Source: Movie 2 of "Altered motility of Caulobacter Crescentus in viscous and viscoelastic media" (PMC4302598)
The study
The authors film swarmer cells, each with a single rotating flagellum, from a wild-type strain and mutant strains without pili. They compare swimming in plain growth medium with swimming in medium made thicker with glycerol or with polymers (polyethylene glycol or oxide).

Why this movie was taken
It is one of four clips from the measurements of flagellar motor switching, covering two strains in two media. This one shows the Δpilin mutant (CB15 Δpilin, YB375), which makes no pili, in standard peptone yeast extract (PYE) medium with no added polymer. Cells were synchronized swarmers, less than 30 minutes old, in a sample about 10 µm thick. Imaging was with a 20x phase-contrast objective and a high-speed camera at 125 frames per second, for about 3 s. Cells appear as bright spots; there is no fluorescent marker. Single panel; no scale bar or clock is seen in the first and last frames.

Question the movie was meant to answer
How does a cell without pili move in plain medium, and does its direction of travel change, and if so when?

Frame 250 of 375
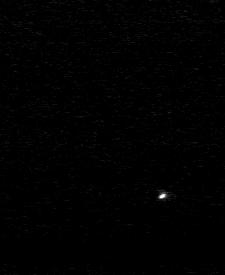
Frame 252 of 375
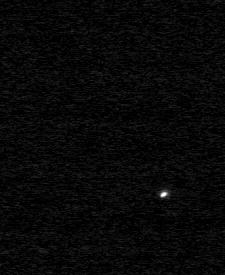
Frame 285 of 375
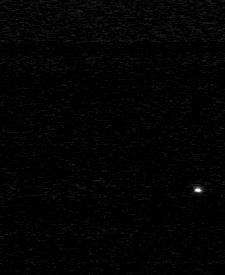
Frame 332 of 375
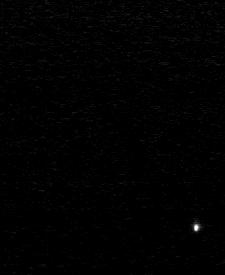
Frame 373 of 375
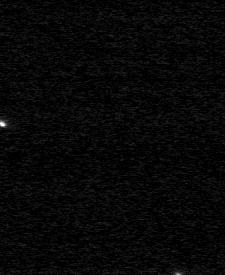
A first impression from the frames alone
Brief backing-up, then a body swing of about 75° and exit at nearly a right angle: a probable flick in a pilus-free cell. Seen: the cell advances until about frame 297, retreats along its path for about 0.03 s (half a blurred image length), swings its body axis within 30-40 ms, and leaves at roughly 90-100° to both the old heading and the retreat, at full speed. Established: in polarly flagellated swimmers, a pull-to-push switch can compress and buckle the hook. Inference: the switch and the buckling are separate events, with one to a few frames of forward thrust before the hook gives way. The delay before the swing is the informative quantity. It is also a flick without pili, so polar pili cannot be its cause here.

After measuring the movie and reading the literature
Cell without pili reverses, then flicks sideways
One swimming Caulobacter cell that lacks pili briefly backs up, then swings its body and leaves almost sideways, which matches the "flick" turn already known for this bacterium and is marked as a switch in the paper's own figure.

The tests that would prove a flick, seeing the hook bend and the motor change direction, cannot be run on this movie. Nor is the delay, which the reader thought the informative quantity, reproduced: in 0 of 3 other reorienting turns did a fit resolve it.

The cell has one polar flagellum and no pili. It reverses near frame 219, swims back along a curved path for 0.62 s, and turns again near frame 297. That second turn is as described, in this one event. The reversal falls at frame 296.9. The cell backs straight up its track by 2.5 px with its axis unchanged to frame 299, against 0.2 px noise. No other point in the movie except the first reversal shows such backward movement. In frames 300-303 the centre almost stops and the body swings 65-75°, visible in raw crops. It leaves at 91-95° to its old heading, at normal speed.

The swing is not unusual for its size. The body turned by a similar angle (62°) at frames 234-245, but gradually, while moving along the curve. What marks frames 297-303 is a fast swing with the centre stopped.

The best explanation is run-reverse-flick: the flagellum switches from pulling to pushing, the hook is compressed and buckles. In plain medium both swimmers, one Δpilin and one wild type, show a near-180° reversal followed by a sideways turn (2 of 2). In the polymer movies 7 of 9 turn pairs alternate, with several borderline angles, and 2 of 9 do not. A surface encounter remains possible because depth is unknown, though spot brightness and width did not change.

The delay is 13 ± 9 ms by fit and 20-25 ms by eye. PMC8478464, citing Son 2013, already states that buckling follows reversal within about 10 ms in Vibrio. My value cannot be told apart from that. PMC8175578 already documents right-angle flicks in C. crescentus at the pull-to-push switch.

A pilus cannot be needed for this one turn, since the strain makes none. The paper says Δpilin swims forward and backward like wild type, and describes the species as forward-backward-flick. Its Fig. 6, top left, shows this very cell with this turn circled as a switch, though it does not describe the retreat, swing or delay in what I read.

So the observation holds, the mechanism is the accepted one but inferred, and the finding is ordinary. What is left as new is one imprecise delay. High-speed imaging of many labelled cells would be needed to use it.

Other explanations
1. Wall or coverslip encounter (chamber about 10 µm): about 6%. For: run 2 is curved, as near a surface. Against: full-speed straight back-track first, brightness and spot width unchanged (medians 6299, 6932, 7006; major axis 2.35, 2.37, 2.36 px). Depth is not measured, so not excluded.
2. Hit on a particle: about 3%. No second object in crops. Mean background within 25 px of the turn peaks at 22 against 13 elsewhere; this is probably the cell's own halo, but it is not a clean negative.
3. Two quick switches or a pause: about 2%. Centre is nearly still in 300-303, but the axis rotates then.
4. Rotational diffusion or wobble: under 1%; 65-75° in 32 ms against 7-16° jitter.
5. Tracking or compression artefact: under 1%; the rotation is visible in raw crops.

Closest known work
Nearest: PMC8175578 (opened, passages): 3D tracking of C. crescentus; reversal at push-to-pull, approximately right-angle flick at pull-to-push. Same species and turn; differs in giving no sub-30 ms delay in the passages read. PMC8478464 (opened, passages): V. cholerae run-reverse-flick; buckling typically within about 10 ms after reversal (citing Son 2013, not opened), flick occurrence falls with reduced sodium-motive force and speed. Same reversal-then-buckling order and load idea; different genus. PMC4302598 (source): plots this event as a switch. PMC5703839 (opened by keyword): only cites Son 2013. PMC4939472 (Morse 2016): not available. Left as new: one imprecise delay value in one pilus-free Caulobacter cell.

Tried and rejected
Tests that came out against or were unusable: (a) delay in other reorienting turns: wild-type PYE 0 ms, Δpilin PEG 5 and -25 ms, so no strain or load comparison; (b) axis step alone does not single out the event: 62° at frames 234-245 on the curved run; (c) alternation broken in 2 of 9 polymer pairs; (d) wobble peak at 47-54 Hz is near the 62.5 Hz limit and may be aliased, not used to assign motor sense; (e) background near the turn is higher than elsewhere, probably halo; (f) scale-bar speed of about 58 µm/s exceeds Fig. 5. Tests that cannot be run: hook or filament imaging, cell depth, many Δpilin PYE tracks. Ten searches found no Caulobacter delay; Son 2013, Liu 2014 and Morse 2016 were not readable here.

